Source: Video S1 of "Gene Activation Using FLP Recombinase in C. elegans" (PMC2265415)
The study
The authors build transgenes for the nematode C. elegans in which a removable "off cassette" (mCherry plus a transcription terminator, flanked by FRT sites) separates a promoter from a gene of interest. FLP recombinase, here made from a heat-shock promoter, is meant to cut the cassette out.

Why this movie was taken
It is a behavioural test of the system with GFP-tagged tetanus toxin light chain, a protease that cleaves synaptobrevin, under the GABA-neuron promoter Punc-47 (probably strain EG4860). Transgenic worms are shown before and after heat shock (34° for one hour; the text describes behaviour 24 hours later). An unc-25 mutant, which cannot synthesise GABA, is included for comparison. The frames seen are greyscale views of worms on a plate, with no fluorescence; the picture fills only the upper left of a black frame. The conditions probably follow one another in the caption's order, but the two frames seen carry no labels. The text describes testing worms by touching the head. Frame interval and scale are not given.

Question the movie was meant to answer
How do the transgenic worms move before and after heat shock, and how does this compare with the unc-25 mutant?

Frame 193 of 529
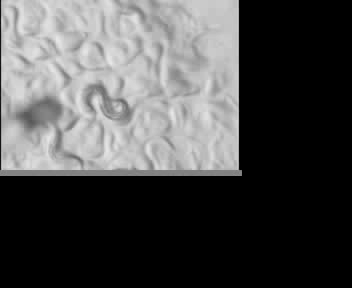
The nematode crawls by bending its body in waves. Excitatory cholinergic motor neurons contract body-wall muscle on one side, dorsal or ventral, and also drive GABA neurons that relax the muscle opposite. GABA release needs synaptobrevin, which lets synaptic vesicles fuse with the membrane. Heat shock makes FLP, FLP is meant to cut out the off cassette, and the GABA neurons should then make tetanus toxin, which cleaves synaptobrevin. A title just before this frame names these worms as the toxin animals after heat shock. The untreated toxin animals shown earlier set the comparison: one, pressed at its probable head, slid away along its own track by over a quarter of its body length within about 14 frames. Its midbody bends stayed fixed to the agar as waves passed. In other work, worms lacking GABA shorten more after a hard touch and leave more slowly than wild type (PMC7986531).

Here one worm holds two deep, opposite bends, with one end curled almost into a closed loop. Muscle tone must therefore differ between the two sides, so it is not caught in a whole-body shrink. The tight curl could be a turn; the dark, blurred object nearby is possibly the touching tool. Curving tracks on the plate record earlier crawling by this or other worms. A single posture shows neither speed nor touch response.

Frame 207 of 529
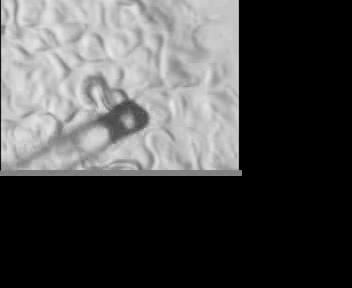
The worm is resting in a held posture as the touch arrives. Its two opposite bends stay put while the tool approaches, so no wave is travelling along the body. The motor neurons and muscle are holding the bends or letting them relax only slowly, and I cannot tell which. Pausing is normal in *C. elegans*, so this stillness does not indicate silenced GABA neurons.

The blurred object was indeed the tool: it sharpens as it is lowered and ends up over the curled end, about to press it. Since the curl was there before this contact, this touch did not cause it. If that end is the head, touch neurons (ALM and AVM, from other work) should excite the interneurons for backward crawling. GABA then relaxes the muscle opposite each contraction, which in other work is needed for fast escape but not for slow crawling (PMC7986531).

The uncovered bend looks slightly narrower, but the tool may simply hide or push it. I see neither clear backing nor shrinking yet, and the tool hides the critical end.

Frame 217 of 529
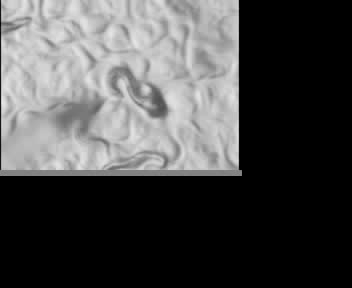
The touched worm has not escaped in the few frames since the press. The tool presses down over its curled end, with a rim forming around the tip where it meets the surface, then lifts away, yet the worm stays beside the same old tracks. The whole field shifts at the end, so its apparent displacement is plate or camera movement.

The upper bend and the free arm of the hook both keep their place, so the body is not yet sliding along its track. In other work, worms lacking GABA hold their posture for a while after a hard touch and then leave slowly, whereas wild-type worms escape fast (PMC7986531). The untreated worm shown earlier was already sliding away this soon after its press. The pause therefore fits GABA neurons silenced by toxin.

It could equally mean an ineffective touch, contact away from the head, or a pinned or injured worm. The touched end emerges against a much darker patch, probably a dent, bacteria or liquid left by the tool. This hides body length, so I cannot call this a shrink.

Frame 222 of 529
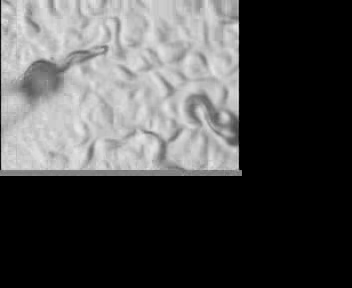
The touched worm stays folded after the tool has left it. Its upper bend and the tight loop around the small gap keep their shape as the plate is moved and carries it toward the edge of view. The tool is no longer pinning it, which leaves sustained muscle contraction, a very slow recovery, injury, or adhesion in surface liquid or bacteria. The untreated worm had already begun to slide away by this many frames after its press, so a delayed recovery would fit lost GABA release, though this compares only one worm with one.

A second worm has now come into view, more extended, with shallow alternating bends. It keeps its place against the neighbouring tracks, so it too is resting, and its motor circuit holds opposite bends without a travelling wave. The tool, still blurred and so above the plate, passes over one end and part of the adjoining bend. It has not touched the worm yet. The exposed end has not shortened or withdrawn, and I cannot tell which end is the head.

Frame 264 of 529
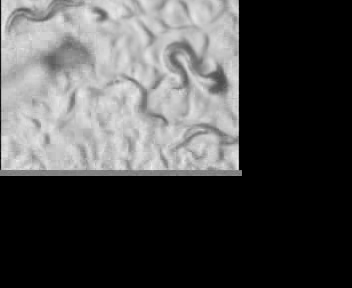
The second worm answers touch at its probable head with a small local shortening instead of an escape. The tool moves to the end opposite the one it first passed over. That end flicks sideways as the tool nears, like a searching head. A first press changes nothing lasting. After the tool comes down again and lifts, the touched tip lies about one body width closer to the rest, while the far end and every bend keep their place, so the tips are about 8% closer together. This fits the anterior shortening described in worms lacking GABA, where both sides contract together. Wild-type worms also shorten briefly, by 5-6% (PMC7986531), and this tip is faint and blurred at the end, so I call it only a probable shrink.

The first worm, which I suspected might be stuck or injured, now crawls slowly away from its touched end. Its free tip slides out of the hook by about two body widths, while the hook keeps its place on the agar and the touched end draws out of the loop. A body sliding along its own track means waves are still passing along it, so alternating contraction survives. The compact dark patch left behind is probably the tool's mark. A third worm appears nearby.

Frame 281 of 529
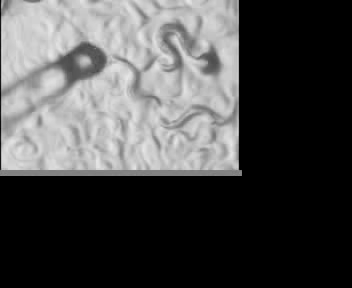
The second worm leaves view as the plate moves, so its test ends without an escape, after only the probable small shortening. The tool now sharpens as it is lowered, or as the focus changes, over plate with no clear worm beneath it. This interval therefore shows unprovoked behaviour or late recovery, not a response to a new touch.

The first worm continues its slow departure. Its hook keeps its place against the neighbouring tracks, but its leading tip curls to one side and reaches slightly farther out, while the dark patch at the touched end stays fixed. Motor neurons are still driving alternating contraction, long after the press. A late, slow movement of this kind fits worms that cannot release GABA better than it fits a paralysed or pinned worm.

The third worm rebends its inner end. That end swings by one to two body widths to the other side of its axis, and a new bend forms behind it, while the outer bends hold still. Such local searching is probably made by the head. Because *unc-25* worms also search and rest in bent postures, it does not tell us whether the toxin is working.

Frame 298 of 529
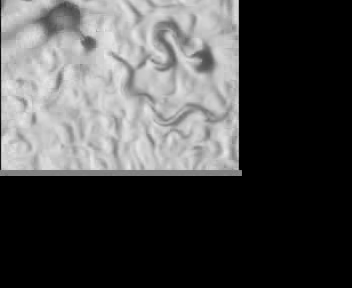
The third worm is probably making a small, unprovoked movement. Its inner end, at first tucked beside a curved line on the plate, straightens into the gap and joins that line by one to two body widths, while its bends stay where they were. That could be an end bending out locally, continuing the earlier swing, or slow crawling: on agar a worm's body slides along its own track, so its bends stay nearly fixed to the plate even as waves pass along it. The trailing end lies at the edge of view, so I cannot separate the two.

The extension precedes the tool's firmest press, which lands beyond this worm, so touch did not clearly cause it. The first worm goes on creeping: its curled leading tip reaches out by roughly another body width toward a neighbouring groove, while its hook stays on the same track. Since the press it has moved away several times more slowly per frame than the untreated worm did. That fits lost GABA release, which in other work slows escape without abolishing the wave (PMC7986531), but one worm of each kind is weak evidence.

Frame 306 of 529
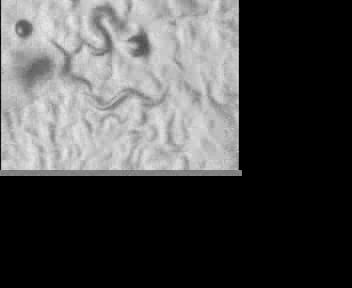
The worms make little resolvable movement of their own: as the plate is moved, the first and third keep their spacing to each other and to the tracks. The third worm's outer end is now clear of the edge of view and stays put. Its inner end swings back by less than a body width, so the earlier extension was more likely head searching than the start of a crawl, although a brief crawl cannot be excluded. Its bends persist through resting muscle tone or slow relaxation.

The tool leaves a round, dark body that stays fixed to the plate while the tool moves away. It is probably liquid, bacteria or a mark in the surface; I cannot exclude a coiled worm. The dark patch beside the first worm is probably similar, because the worm's body has slid out of it while the patch itself stayed where the tool pressed.

With no worm clearly touched, this near-stillness says nothing about GABA release.

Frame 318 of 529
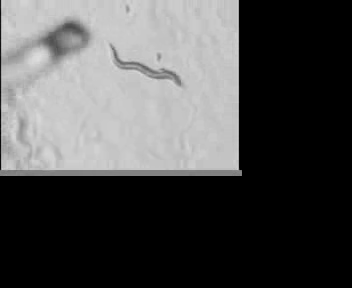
A fourth worm is resting, or nearly so, as the tool is lowered toward it. It was reached by moving the plate without a visible cut, so it belongs to the heat-shocked worms named in the title. Its shallow, alternating bends show that muscle tone differs between the two sides. Resting unc-25 worms bend too, so posture alone cannot show that the toxin is working.

The finer-tapered end, nearest the tool, is probably the tail and the blunter, far end the head. Against a nearby speck, the tapered tip swings slightly outward while the blunt end keeps its place, so this is probably a local bend rather than crawling. The tool has not visibly reached it, so this is not clearly a touch response.

This worm lies on smooth agar beyond the tracked bacterial lawn, so its outline is crisp and its movements can be followed better than those of the earlier worms.

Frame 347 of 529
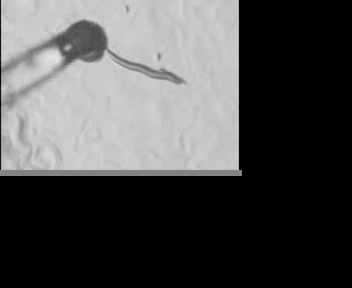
The fourth worm relaxes its bends while staying in place, and does so mainly as the tool lands just beyond its tapered end. That first press appears to miss the tip. A hook there opens out and the midbody bends flatten, while the blunt end shifts by about a body width at most. After the tool lifts, the tapered end straightens a little further, so pressing alone does not hold it. Muscle tone has become more even between the two sides, either because contracted muscle relaxed or because both sides pulled together.

Tip-to-tip distance slightly increases, as flattening predicts, so I see no clear shrink; a small loss along the body would be hard to detect. Touch neurons may have sensed the jolt, but spontaneous relaxation is possible too. The second press reaches the tip only at the end, too late to judge escape.

The first press leaves a small round mark in the plate, so the round body I noted earlier was probably also left by the tool, not a coiled worm.

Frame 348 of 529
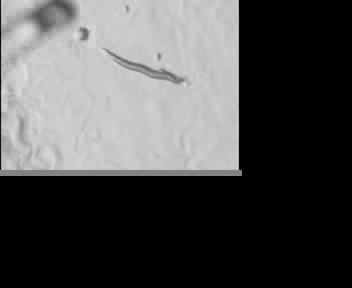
The fourth worm neither escapes nor shrinks as the second press ends. Its tapered end emerges intact and nearly straight as the tool lifts, reaching slightly past where the tool's edge had been. The tip was therefore probably just under the tool rather than newly extended. The blunt end keeps its place beside the neighbouring specks within about half a body width, and the shallow bends change too little to show a new muscle contraction.

If the tapered end is the tail, as I guessed, touch there should excite the forward-crawling circuit. In other work, worms lacking GABA still respond to a hard tail touch, but they shorten more than wild type and generally leave more slowly (PMC7986531), so a test at either end can be informative. Only one frame has passed, however, and the tool may have hovered over the tip without pressing it, so a delayed response remains possible. The straight posture more likely continues the earlier relaxation than reports this contact.

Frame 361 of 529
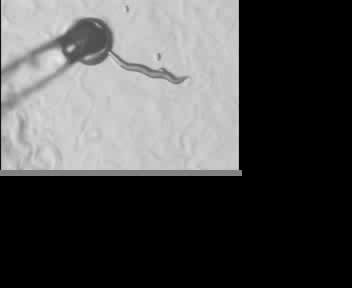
The fourth worm is restoring its body bends and shifting slightly away from the tool, mostly before the tool lands. Its near tip draws back by roughly half a body width while the far end edges outward by less. The nearly straight midbody becomes wavy again, so motor neurons are once more setting different muscle tone on the two sides. This could be a brief slow crawl or local bending, either spontaneous or a delayed response to the earlier press. It is not a clear shrink, since deeper bends alone would bring the tips slightly closer.

The tool then meets the plate at the near tip, starting a probable new touch, but too late to show a response.

The far end, which I called blunt and guessed was the head, now shows a slender upturned tip, so that assignment is insecure. If that is the tail, the touched end is the head, and this is the relevant test: smooth backing would support working GABA release, while whole-body shortening would suggest its loss.

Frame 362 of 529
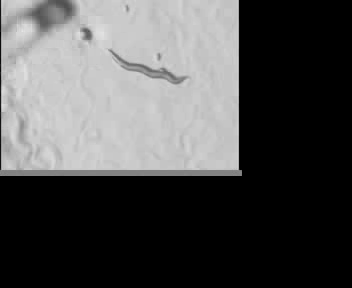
The fourth worm does not respond as the tool lifts: both tips and all its shallow bends keep their place beside the neighbouring specks. It neither backs away nor visibly shortens, so its motor neurons and muscle are probably just holding the resting posture restored before the press.

The worm was possibly never touched. A small dark mark, left where the tool had been, lies several body widths short of the tip, which emerges at what was the tool's outer edge. If this press made the mark, contact with the plate was there and the rounded tool merely overhung the worm, so my reading of a new touch at the tip looks doubtful. The mark could also remain from the earlier press.

Without firm contact, touch neurons may have received too little force to trigger reversal, and only one frame has passed. The stillness therefore says nothing about whether GABA release is intact, and the head remains unidentified.

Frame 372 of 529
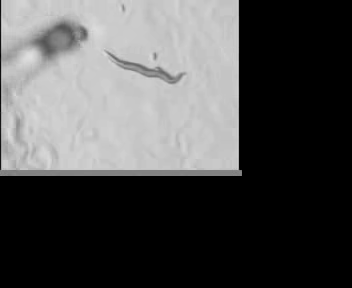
The fourth worm is slowly redistributing muscle tone along its body while staying in place, apparently without being touched. Its far tip swings gradually outward by about half a body width relative to the nearby speck, deepening the hook there, while the bends nearer the tool flatten slightly. Motor neurons are therefore probably increasing the difference in contraction between the two sides at the far end and letting it lessen elsewhere.

The near tip hardly moves and the tip-to-tip distance is essentially unchanged, so this is neither clear backing nor a shrink. A local bend fits better than crawling, though a weak wave that produces little thrust is possible.

The tool comes back only as far as the small mark on the plate, well short of the worm. The movement is probably spontaneous or, less likely, a late response to the earlier press. Resting worms lacking GABA release could also bend this way, so it does not reveal whether the toxin is on.

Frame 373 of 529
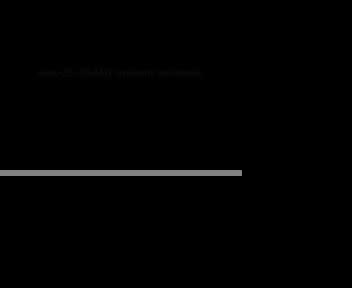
No worm is visible now: the fourth worm's sequence ends abruptly, and a faint, still unreadable line, a new title fading in, replaces it. The worm is last seen holding shallow bends and a hooked far end, without a clear escape or shrink, so its touch response remains unresolved.

The break marks a change of condition, so the next worms should not be assumed to share its genotype or treatment. In the caption's order they should be unc-25 mutants, in which GABA is never made, so a hard touch should make both sides contract together. The segment just ended was titled as the toxin animals after heat shock. If recombination worked in them, toxin was present in their GABA neurons, cleaving synaptobrevin and blocking GABA release. Their behaviour fits that in part: none escaped quickly, the first crept away slowly after a long pause, and the second probably shortened slightly at its touched end. Several presses missed, however, and these frames carry no fluorescence to show that the toxin was made.

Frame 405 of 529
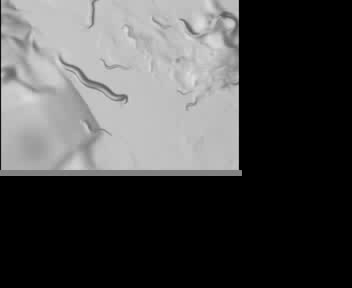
The animals now on view are unc-25 mutants, as a title states. The UNC-25 enzyme, glutamic acid decarboxylase (GAD), makes GABA from glutamate, so their GABA neurons lack the transmitter although their synaptobrevin should be intact. The toxin in the previous, heat-shocked worms should instead block the later step of release, so the two groups should behave alike if it works.

One large worm, probably an adult, holds shallow alternating bends and a sharp hook at one end. Muscle tone can thus differ between the two sides without GABA, probably because cholinergic neurons still excite each side separately. This supports my caution that a bent posture could not reveal toxin. Much smaller worms, probably larvae, lie around it, as expected of a strain that survives and breeds without GABA.

No tool is clearly touching the adult, and one posture shows neither movement nor shrinking. The head is uncertain.

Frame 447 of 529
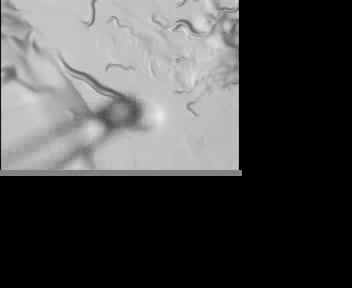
The unc-25 adult swings the end nearest the tool from one side to the other before any contact, while its slender far tip stays put. The hook straightens outward, then curls to the opposite side, so this mobile end is probably the head and the movement is foraging. In other work, GABA from the RME neurons limits head bending, and unc-25 worms bend the head more widely (PMC4854516); the sharp hooks fit that. Cholinergic neurons can evidently still contract each side alternately without GABA.

The tool then presses over the probable head, leaving a dent in the agar, lifts, and comes down again at the end. After this first press the worm neither backs away nor clearly shrinks: its tail keeps its place, its body lies slightly flatter, and its head bends down toward the dent. The visible body is still about as long as before contact, with the tip hidden. The lack of escape fits absent GABA, but the next press may be stronger.

Nearby larvae, presumably also unc-25, rebend, and one shifts place slightly: without GABA, wave-like bending persists at this slow pace.

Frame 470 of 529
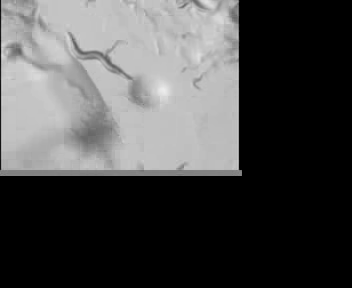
The *unc-25* adult answers a second head press by deepening its bends instead of backing away, and this draws its two ends slightly together. The probable head bends under the tool, and as the tool lifts it emerges at the edge of the dent in the agar. The tail shifts by no more than about half a body width, mostly sideways as the bend beside it deepens. Touch should activate the backward circuit, whose cholinergic neurons excite muscle; without GABA, the opposing muscle is not actively relaxed, so no fast backward wave develops.

The ends come about 5% closer, but the length traced along the body falls by only 3-4%, too little to separate from error or from a tip hidden in the dent. In other work, GABA mutants shorten by 8-10% after such a touch, and both wild type and mutants bend more deeply (PMC7986531). A whole-body shrink is therefore possible here but not shown, and contraction is clearly unequal on the two sides.

A larva meanwhile crawls up to the adult's side, supporting that slow wave-like movement survives without GABA.

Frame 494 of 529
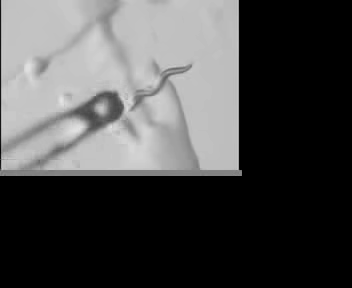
A different *unc-25* worm, on the same plate, reaches out with its probable head before it is clearly touched. The plate is moved by only a short distance, with the dent beside the previous adult still at the edge of view, so the adult's recovery is simply out of frame. In this animal the end nearest the tool, at first tightly hooked, uncurls partly, hooks again, and then reaches out by about one to two body widths against fixed marks in the agar. The far tip stays in place within about half a body width, and the midbody bends keep their places. This is therefore better read as the head straightening and searching than as a crawl along the track.

Cholinergic neurons can evidently still contract and release each side of the head without GABA, as in the earlier adult and larvae. The tool reaches the plate just beside the probable head only at the end, so whether touch makes this worm shrink is still untested. Because a hooked head hides part of its length, any later withdrawal must be compared with this hooked posture.

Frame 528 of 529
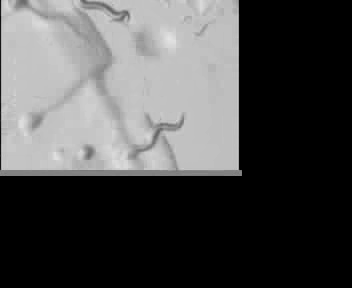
The *unc-25* worm withdraws its probable head after a second press, without backing away. A first press right beside the head dents the agar and the worm keeps reaching out, its head nearly straight. After the second press lifts, it draws this end back by roughly two body widths within about ten frames. Its tail curls sideways but does not move back along the track, and the midbody bends stay where they were, so I see no backward wave.

A head pulled in while the tail stays is what local co-contraction without GABA should look like, so this may be a shrink. The visible body shortens by more than a tenth, but before touch, with the head hooked, it looked just as short. Part or all of the change could therefore be the head bending out of sight. Compression also blurs the head at the end.

As the plate moves back, the first *unc-25* adult begins to return to view beside its dent, its head end tightly hooked, fitting exaggerated bending without GABA. Both mutants thus lack a fast escape, and neither shortening is free of bending.

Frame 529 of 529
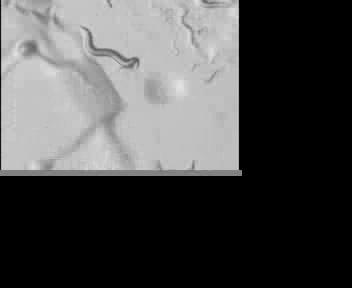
The *unc-25* worms show no movement of their own in this last step. The plate has shifted, carrying the tested worm almost out of view, and the neighbouring hooked worm keeps its place relative to the marks in the agar. One frame is too short for slow crawling to show, and the tested worm's recovery goes unseen.

The hooked worm is the first *unc-25* adult, lying beside the same dent and agar edge as when it was pressed. Its probable head is folded tightly and lies about two body widths back from the dent, its midbody bends are where they were, and its tail tip has moved at most slightly outward. While out of view it has therefore folded or withdrawn its head and perhaps crept back a little, but it has not escaped. Cholinergic neurons can hold such side-to-side differences in muscle tone without GABA, and the fold fits a poorly restrained head.

The heat-shocked toxin worms resembled these mutants in lacking a fast escape, unlike the untreated worm that slid away at once. Equivalence is suggested but not measured, because so few worms were touched cleanly.

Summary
*C. elegans* crawls when cholinergic motor neurons contract muscle on one side and GABA neurons relax the opposite side. FLP should remove the off cassette and let toxin block GABA release by cleaving synaptobrevin. The *unc-25* worms instead never make GABA.

Titles name three groups. Before heat shock (34–160), a toxin animal pressed at its probable head (72) slid away along its own track by over a quarter of its length by 86 and went on moving. A second, coiled worm drew in its touched end, then reached out again.

After heat shock (193–372), no worm escaped fast. The first paused after its press (208–210), then crept from its touched end (about 226–300). The second's touched tip ended one body width nearer its body (246–263). The fourth straightened (318–347), then bent again (348–362).

*unc-25* worms (405–529) bent slowly and swung their heads widely. The adult deepened its bends after its second press (447–470); another worm withdrew its head (513–525). Times are frame numbers only.

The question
The movie shows a difference before and after heat shock and a partial match to *unc-25*. The untreated worm began to leave within a few frames, moving roughly four times faster per frame than the first heat-shocked worm later did, if frame rate and magnification were equal. This compares one worm with one.

Heat-shocked and *unc-25* worms both still bend alternately but lack a fast escape. This agrees with other work, in which worms lacking GABA shorten more after a hard touch, keep their posture for a while and leave slowly, although they can crawl slowly both ways (PMC7986531).

A clear whole-body shrink was not shown in either group. The second heat-shocked worm's 8% loss of end-to-end distance is the best candidate. The *unc-25* adult's traced length fell only 3–4%, and the other mutant's head may have hooked out of sight. Heads were inferred, several presses missed, and no fluorescence shows the toxin.

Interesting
1. The first heat-shocked worm left late and slowly, sliding along its own track (226–300). Toxin may remove fast escape but spare the wave itself. Confidence is moderate, as it may have been injured or touched on the tail. Timing escapes after scored head and tail touches, in heat-shocked animals with and without the toxin transgene, would test this.

2. The second heat-shocked worm's touched tip drew in while every bend stayed fixed (246–263). This may be local co-contraction of dorsal and ventral muscle. Confidence is low to moderate, because the tip was blurred. Muscle calcium imaging on both sides with midline length tracking would separate it from bending.

3. The *unc-25* adult's probable head hooks one way, then the other, before contact (405–434). Loss of RME inhibition is known to widen head bends (PMC4854516). Confidence is moderate, as the head is inferred. Restoring *unc-25* only in RME neurons should reduce swing angle.

